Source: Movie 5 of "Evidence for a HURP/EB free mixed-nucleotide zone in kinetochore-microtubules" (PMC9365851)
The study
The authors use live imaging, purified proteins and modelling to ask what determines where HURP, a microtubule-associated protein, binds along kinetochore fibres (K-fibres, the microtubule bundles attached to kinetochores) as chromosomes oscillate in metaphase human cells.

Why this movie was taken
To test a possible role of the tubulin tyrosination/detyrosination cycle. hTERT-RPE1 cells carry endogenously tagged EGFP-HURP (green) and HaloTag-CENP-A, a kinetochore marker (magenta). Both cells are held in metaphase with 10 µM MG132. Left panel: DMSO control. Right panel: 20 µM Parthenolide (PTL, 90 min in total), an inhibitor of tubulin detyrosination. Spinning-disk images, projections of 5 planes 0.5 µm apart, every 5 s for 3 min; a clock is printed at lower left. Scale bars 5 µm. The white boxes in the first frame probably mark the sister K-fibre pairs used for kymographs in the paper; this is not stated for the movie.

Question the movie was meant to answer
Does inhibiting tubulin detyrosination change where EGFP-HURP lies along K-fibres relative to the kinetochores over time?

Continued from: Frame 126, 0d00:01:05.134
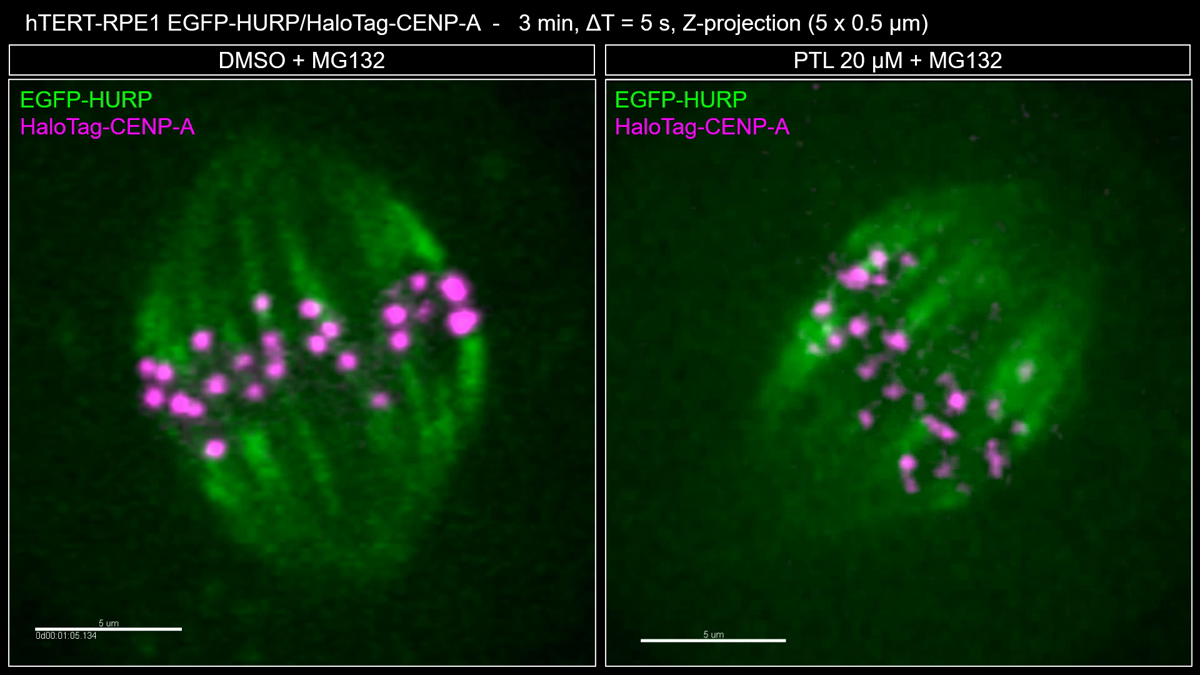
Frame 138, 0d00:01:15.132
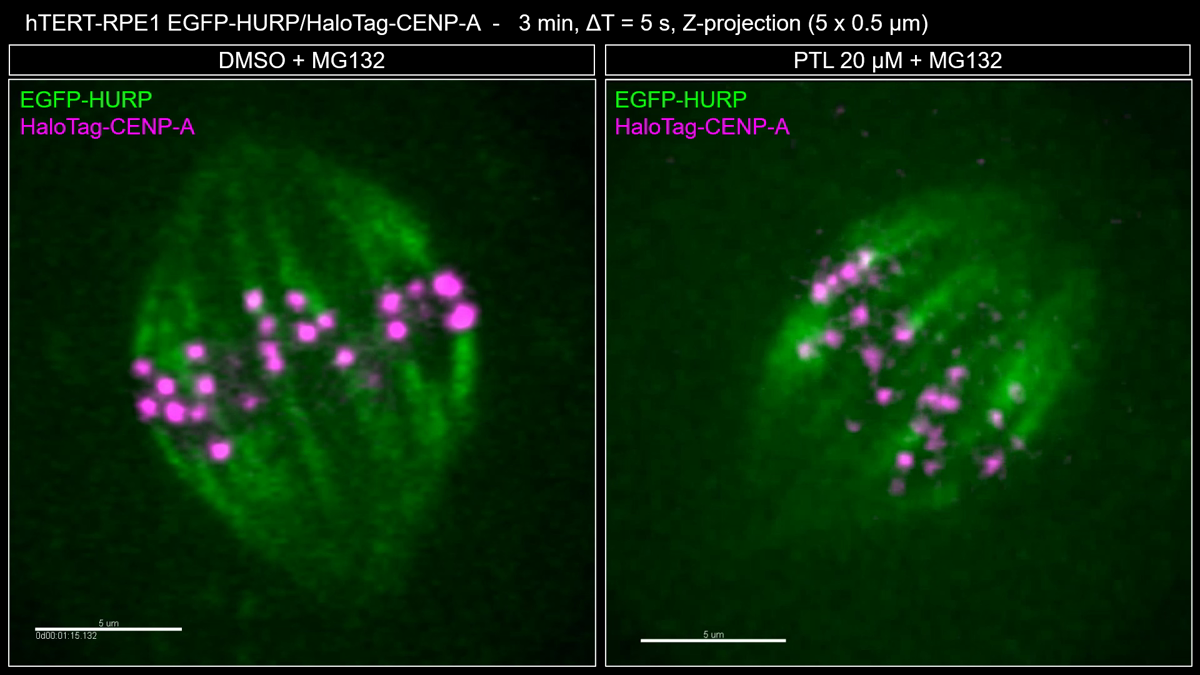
Neighbouring pairs at one edge of the control plate move by different amounts, so whole-spindle rotation alone cannot account for their motion. The outermost pair stretches from about 1.15 to 1.35 µm as one CENP-A spot moves outward, partly sideways. Its neighbour instead travels about 0.4 µm toward one pole at a nearly steady spacing of 1.0-1.2 µm, and the pair that was travelling stretched recoils from about 1.7 to 1.2 µm as one sister moves inward.

Mid-plate, two leading kinetochores advance another 0.3-0.4 µm toward their pole and stay in contact with HURP, so their K-fibres are probably still shortening and no HURP-poor tip is visible. A third kinetochore overlapping HURP barely advances, and an extra CENP-A spot resolves behind it, so its sister is uncertain. HURP stripes elsewhere blur, along with some fading CENP-A spots, which points to depth rather than HURP loss.

In the parthenolide cell, the central kinetochore tracked earlier advances another 0.3 µm, then holds, nearly touching its HURP stripe. This strengthens the case that HURP's zone stays put as the fibre shortens despite the drug, though pairing remains tentative.

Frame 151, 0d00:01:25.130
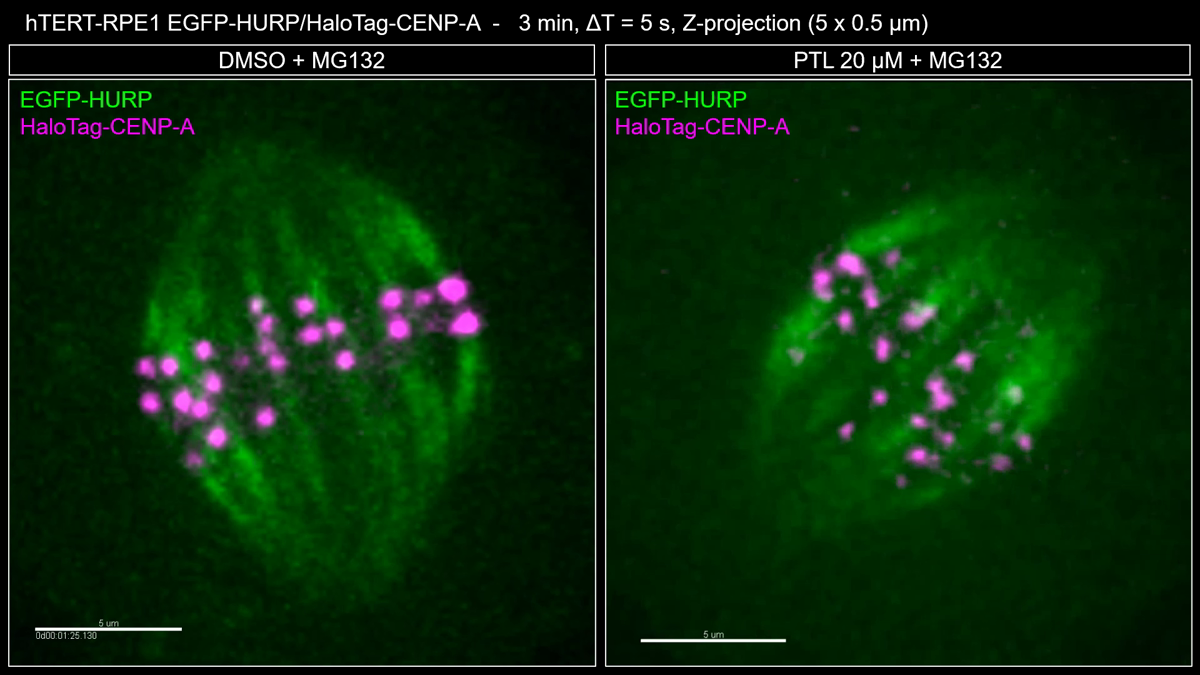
Sister pairs in the control plate are changing direction independently. On one side, a pair that had been travelling reverses: its leading CENP-A spot advances about 0.6 µm toward the other pole and the trailing spot about 0.5 µm, so the spacing rises only slightly, from about 1.1 to 1.2 µm, and the leading K-fibre is probably shortening. Close by, another pair recoils from about 1.5 to 1.1 µm as the sister nearest the opposite pole moves back inward. HURP stays behind on that side, as expected if the fibre regrows with HURP-poor lattice, but the sharper stripe nearby cannot be matched to it with certainty.

Mid-plate, the leading kinetochores begin to back off by about 0.3 µm. One that had sat at the tip of a sharp HURP stripe is now about 0.5 µm short of it, which probably marks the switch to growth; its neighbours still touch or flank HURP. HURP stripes regain sharpness, supporting focus rather than HURP loss as the cause of the earlier blur.

In the parthenolide cell, the tracked kinetochore advances another 0.6 µm, mostly in the first step. Its CENP-A signal is now elongated, and only the leading part lies on HURP. That part could be a second kinetochore, and neighbours share some of the shift, so contact at the stripe's end is firmer than true overlap.

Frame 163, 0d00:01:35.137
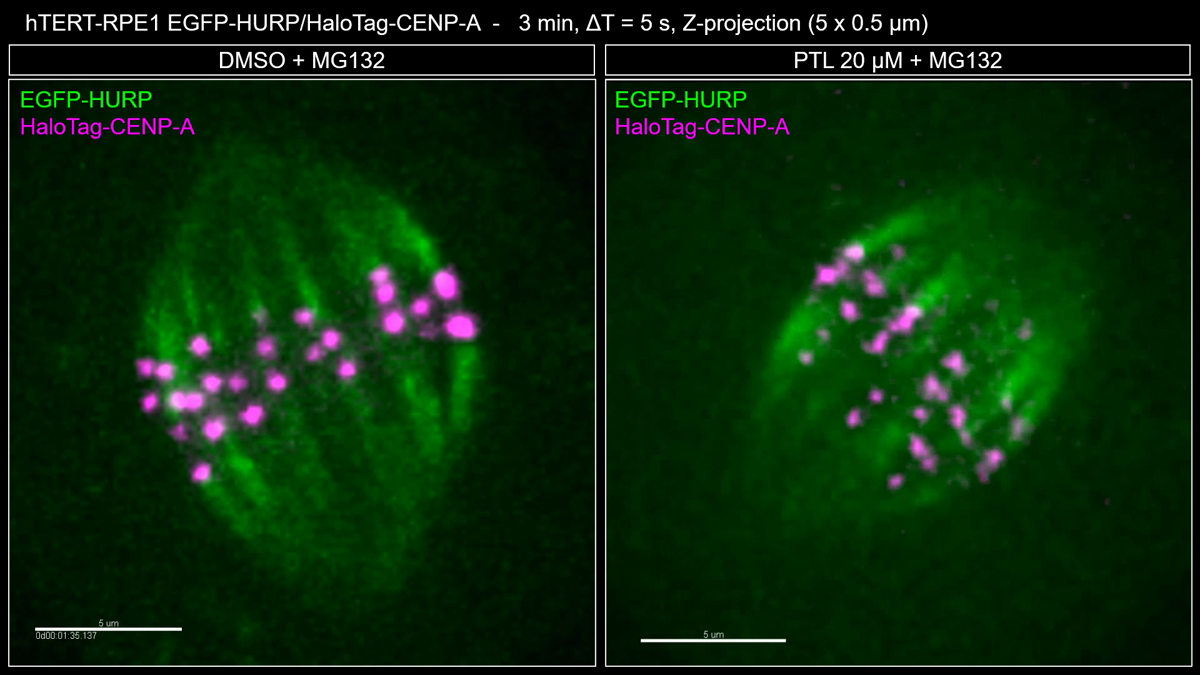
Several control pairs now change spacing independently while the middle of the plate bows 0.3-0.7 µm toward one pole. A widely stretched probable sister pair recoils over both steps, from about 2.0 to 1.2 µm, mainly because one sister moves inward. Near one plate edge, an elongated CENP-A signal resolves as one kinetochore moves about 0.8 µm toward the opposite pole, probably behind a shortening K-fibre. On the other flank, a kinetochore moves about 0.5 µm along a HURP-bearing fibre, though its brightening suggests that it also changes depth.

Mid-plate, a gap is opening. The kinetochore that had touched the tip of a sharp HURP stripe moves another 0.3 µm away from that fibre's pole while the stripe stays, leaving a dim interval of about 0.8-0.9 µm. This fits a K-fibre growing with HURP-poor lattice, although the bowing plate shares the motion. The adjacent kinetochore, also moving away, still flanks the same stripe, so not every fibre here shows a gap.

In the parthenolide cell, the tracked kinetochore stops advancing and backs off by about 0.3 µm while its elongated signal still touches HURP. The stripe sharpens, so blur alone is a less likely cause of the contact, which supports HURP keeping its place despite the drug, though depth and pairing stay uncertain.

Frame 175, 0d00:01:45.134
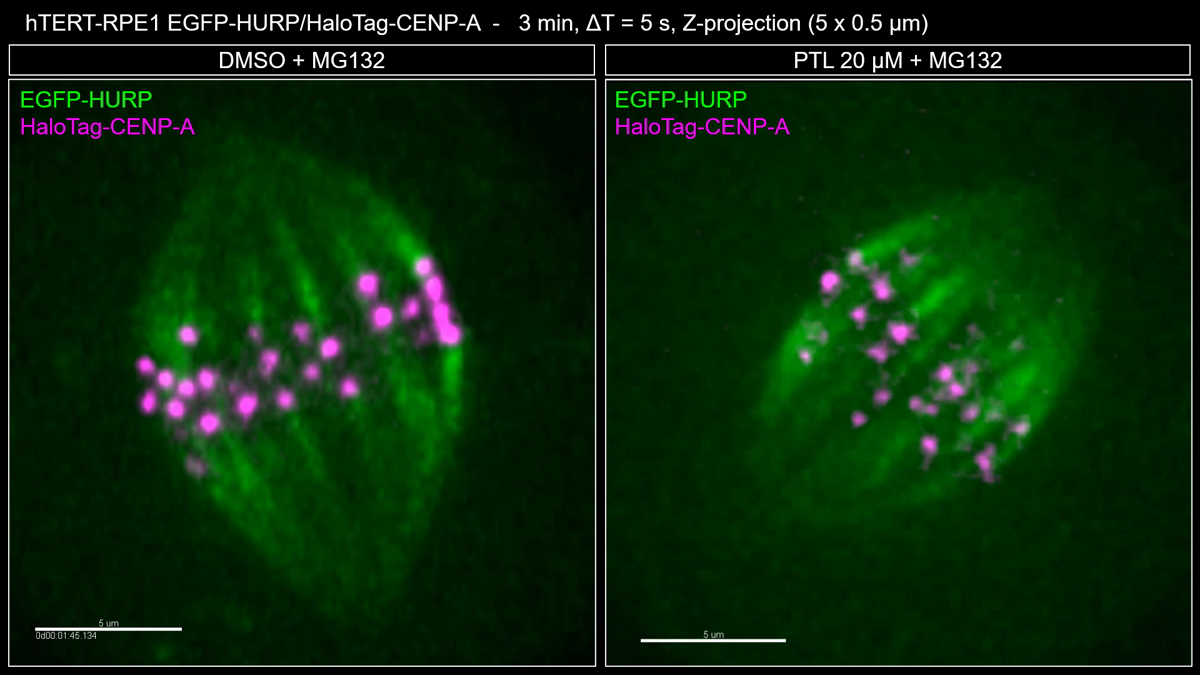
The parthenolide cell now probably begins a switch from shrinkage to growth. The central kinetochore that had led into its HURP stripe backs away by about 0.3 µm, with its presumed sister following slightly less, while the stripe sharpens and stays in place. The CENP-A signal that had lain on the stripe disappears, so some of the apparent pull-away is loss of that part, probably a second kinetochore leaving the imaged depth. The dim gap that begins to show fits a fibre adding HURP-poor tubulin despite the drug; pairing and fragmented CENP-A keep it tentative. HURP exchanges with a half-time near 25 s in metaphase HeLa cells (PMC10361663), so a steady stripe end means that binding is maintained there, not that the same molecules remain.

In the control, the mid-plate gap widens to about 1.2 µm, and a second gap opens beside it. A kinetochore flanking the same HURP stripe moves about 0.5 µm away, mostly in the first step, with its probable sister ahead, while the stripe stays. The kinetochore dims, however, and neighbours share some of the drift. At one plate edge, clustered CENP-A resolves into a row; the outermost spot advances about 0.6 µm poleward to meet HURP, probably as its fibre shortens, though that flank also shifts inward.

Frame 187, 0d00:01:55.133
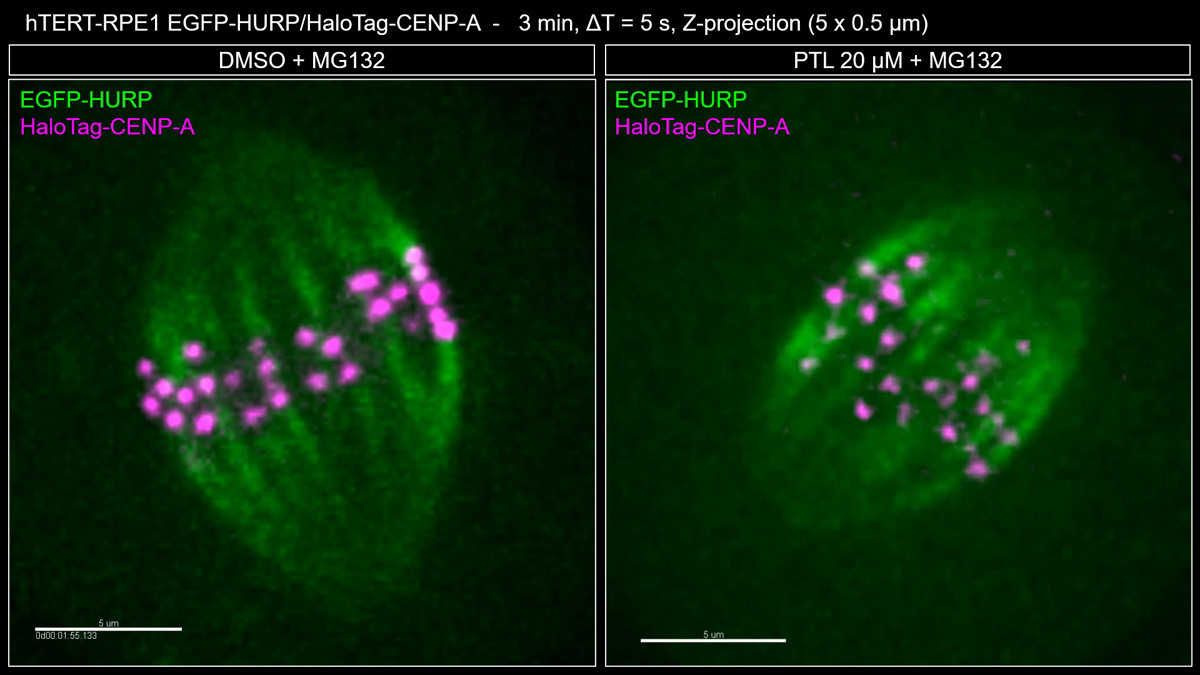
The parthenolide cell's tracked fibre probably keeps growing without extending its HURP zone. Its central kinetochore retreats another 0.4-0.5 µm over both steps, and its presumed sister moves the same way by a similar amount. The HURP stripe largely stays, leaving a dim interval before CENP-A. Kinetochores on the nearer flank do not share this shift, although some central ones do, so local sliding of fibres could contribute. This strengthens the earlier reversal and argues against detyrosination being essential for the gap.

Mid-plate in the control, a pair behaves similarly: both sisters drift 0.2-0.3 µm away from the HURP stripe and the gap persists at about 1 µm, while a neighbouring pair recoils from about 1.5 to 1.1 µm because its opposite-facing sister moves inward. Differential motion therefore supports fibre growth, though the stripe dims. At the plate's edge, the outermost kinetochore moves another 0.4 µm poleward and overlaps HURP more clearly, probably through fibre shortening with some plate rotation.

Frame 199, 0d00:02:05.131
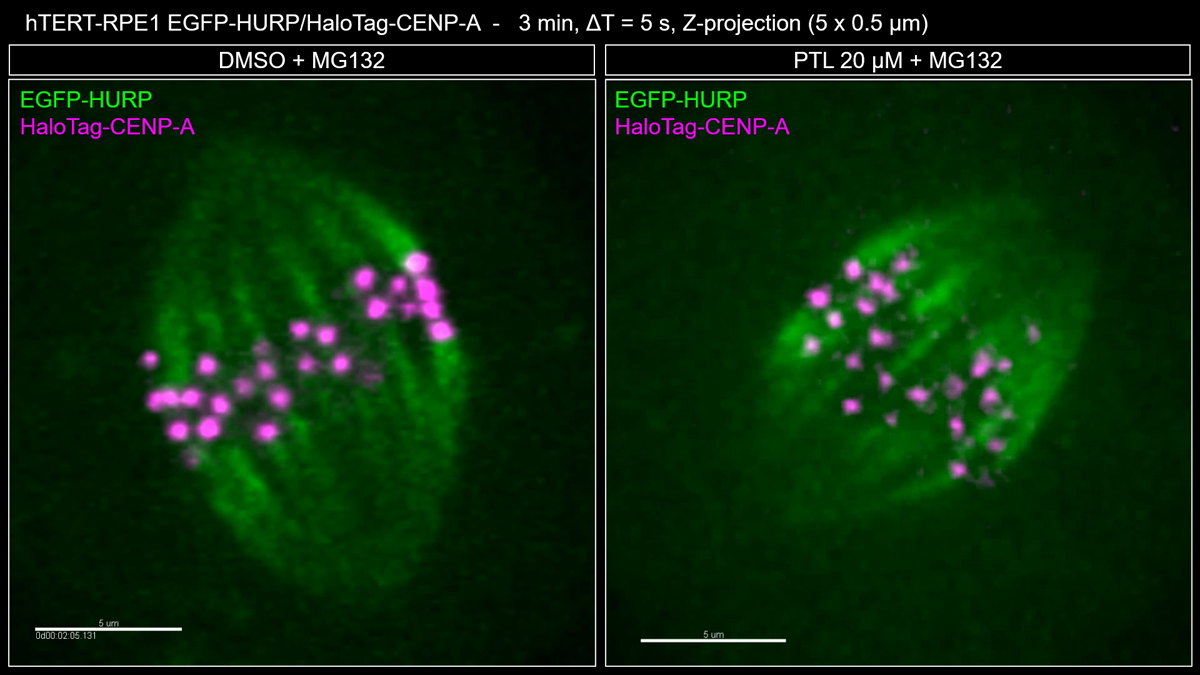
Sister pairs in the control's plate again behave independently. Near one flank, a probable pair travels toward one pole over both steps: its leading kinetochore moves about 0.8 µm and the trailing one about 0.65 µm, stretching the pair from about 1.2 to 1.4 µm, as if the leading K-fibre shortens and pulls. A widely stretched mid-plate pair instead recoils from about 1.6 to 1.15 µm in the first step, then holds. The neighbouring mid-plate kinetochores that had drifted away from a HURP stripe now return by about 0.4 µm, mainly in the second step. The dim gap narrows but does not close, which fits a switch back toward shrinkage, although plate bending contributes.

In the parthenolide cell, the tracked central pair moves another 0.3-0.4 µm from its HURP stripe at nearly unchanged spacing. The gap persists and may widen, but kinetochores on the nearer flank now shift similarly, so this step adds less evidence for fibre growth than the earlier reversal. HURP remains enriched near the chromosomes.

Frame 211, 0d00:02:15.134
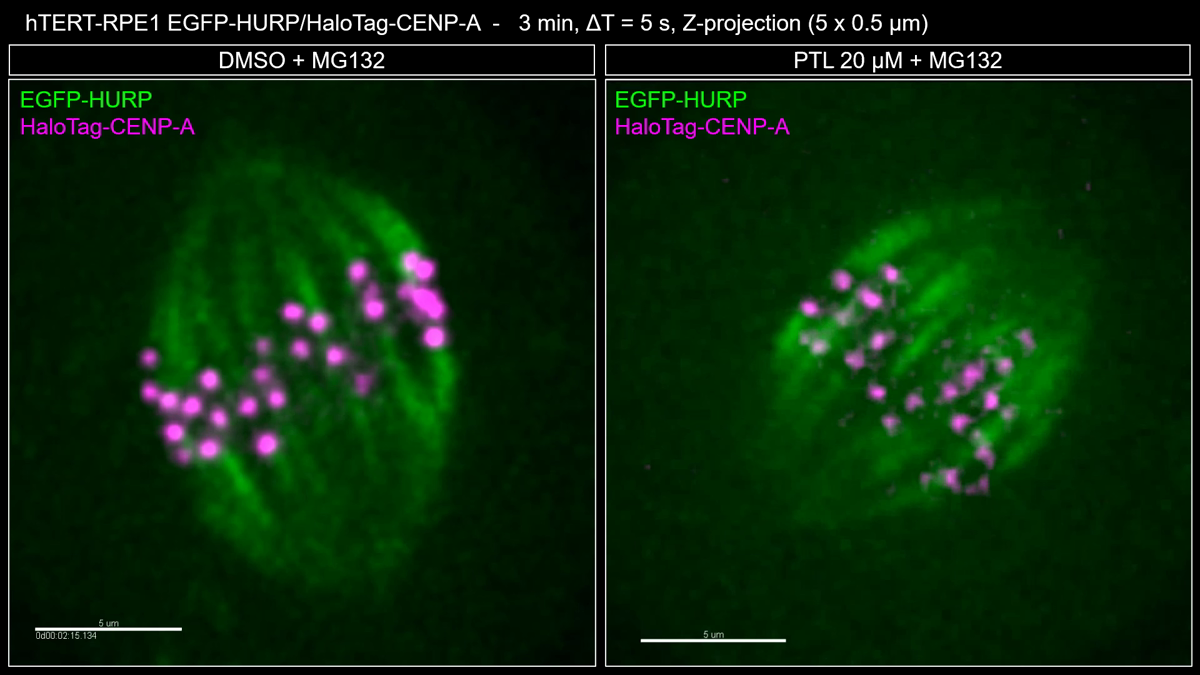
Mid-plate control kinetochores probably continue the reversal suspected earlier. Over both steps, leading CENP-A spots advance 0.5-0.7 µm poleward and their presumed sisters somewhat less in one pair and equally in the other, stretching the former by about 0.15-0.2 µm. One leader now reaches a HURP stripe whose end hardly moves, closing the dim gap of about 1.1 µm as expected if a shrinking fibre loses its HURP-poor tip.

On one flank, several kinetochores move toward the opposite pole. One advances steadily by about 0.6-0.7 µm to the end of a sharp HURP stripe. Opposing flank and mid-plate motion means plate rotation contributes, but the narrowing gaps show that kinetochores also move relative to HURP.

In the parthenolide cell, many kinetochores in both halves of the plate shift about 0.3-0.6 µm toward one pole. The tracked central pair is among the few that stay put, and its HURP stripe also holds position, so the gap simply persists at about 1.5 µm. The fibre has probably paused between growth and shrinkage; a holding gap cannot by itself show whether HURP follows a moving kinetochore.

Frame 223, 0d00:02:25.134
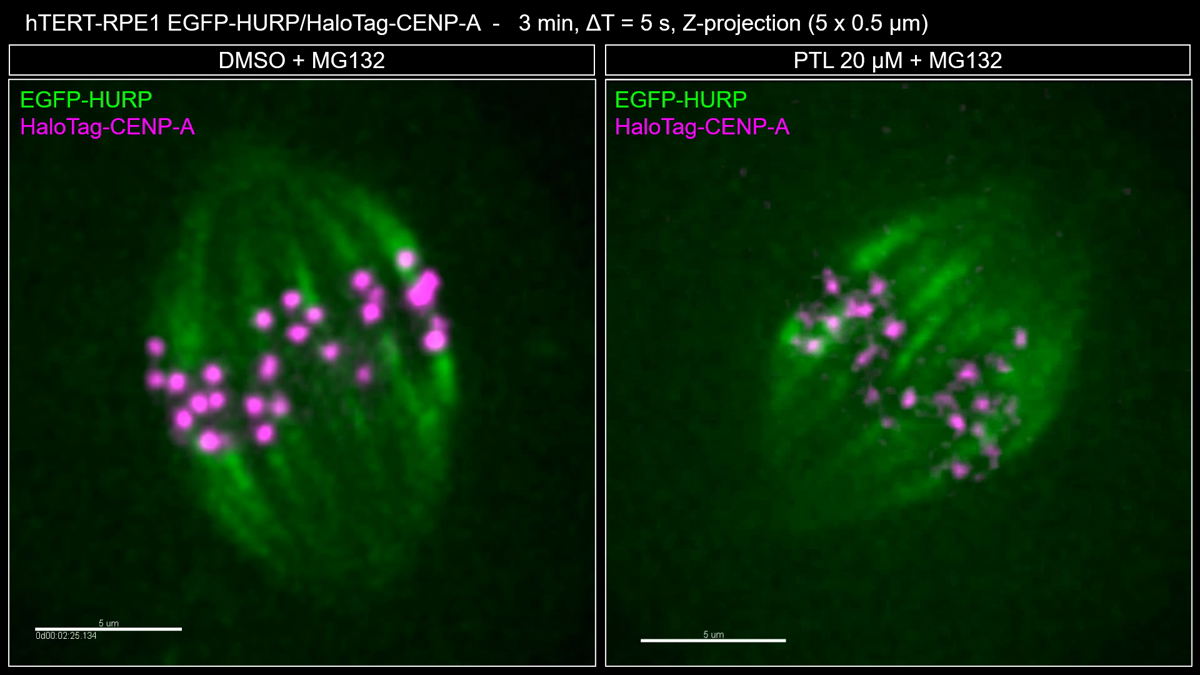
Control kinetochores at one plate flank now move against those in the middle, so some pairs stretch while others recoil. A probable mid-plate pair stretches steadily from about 1.0 to 1.6 µm: its leading CENP-A spot advances 0.9 µm poleward and its sister only 0.3 µm, probably pulled by a shortening K-fibre, although the leader also brightens, so some depth change is likely. A pair near one flank recoils from about 1.45 to 1.2 µm, and one near the other from 1.35 to 0.9 µm, mostly in the second step. The mid-plate kinetochore that was closing on its HURP stripe touches it, extending the earlier reversal.

In the parthenolide cell, the tracked central pair probably reverses again. Its leading kinetochore, which had retreated from the HURP stripe and paused, advances about 0.6 µm back toward it, mainly in the first step; its presumed sister follows by only 0.3 µm, so the pair stretches from about 1.1 to 1.4 µm. The stripe stays in place and the gap narrows from about 1.5 to 1.1 µm, as expected if the fibre is shortening. Several flank kinetochores move the opposite way, so plate movement does not explain it, but fragmented CENP-A keeps the fibre assignment tentative.

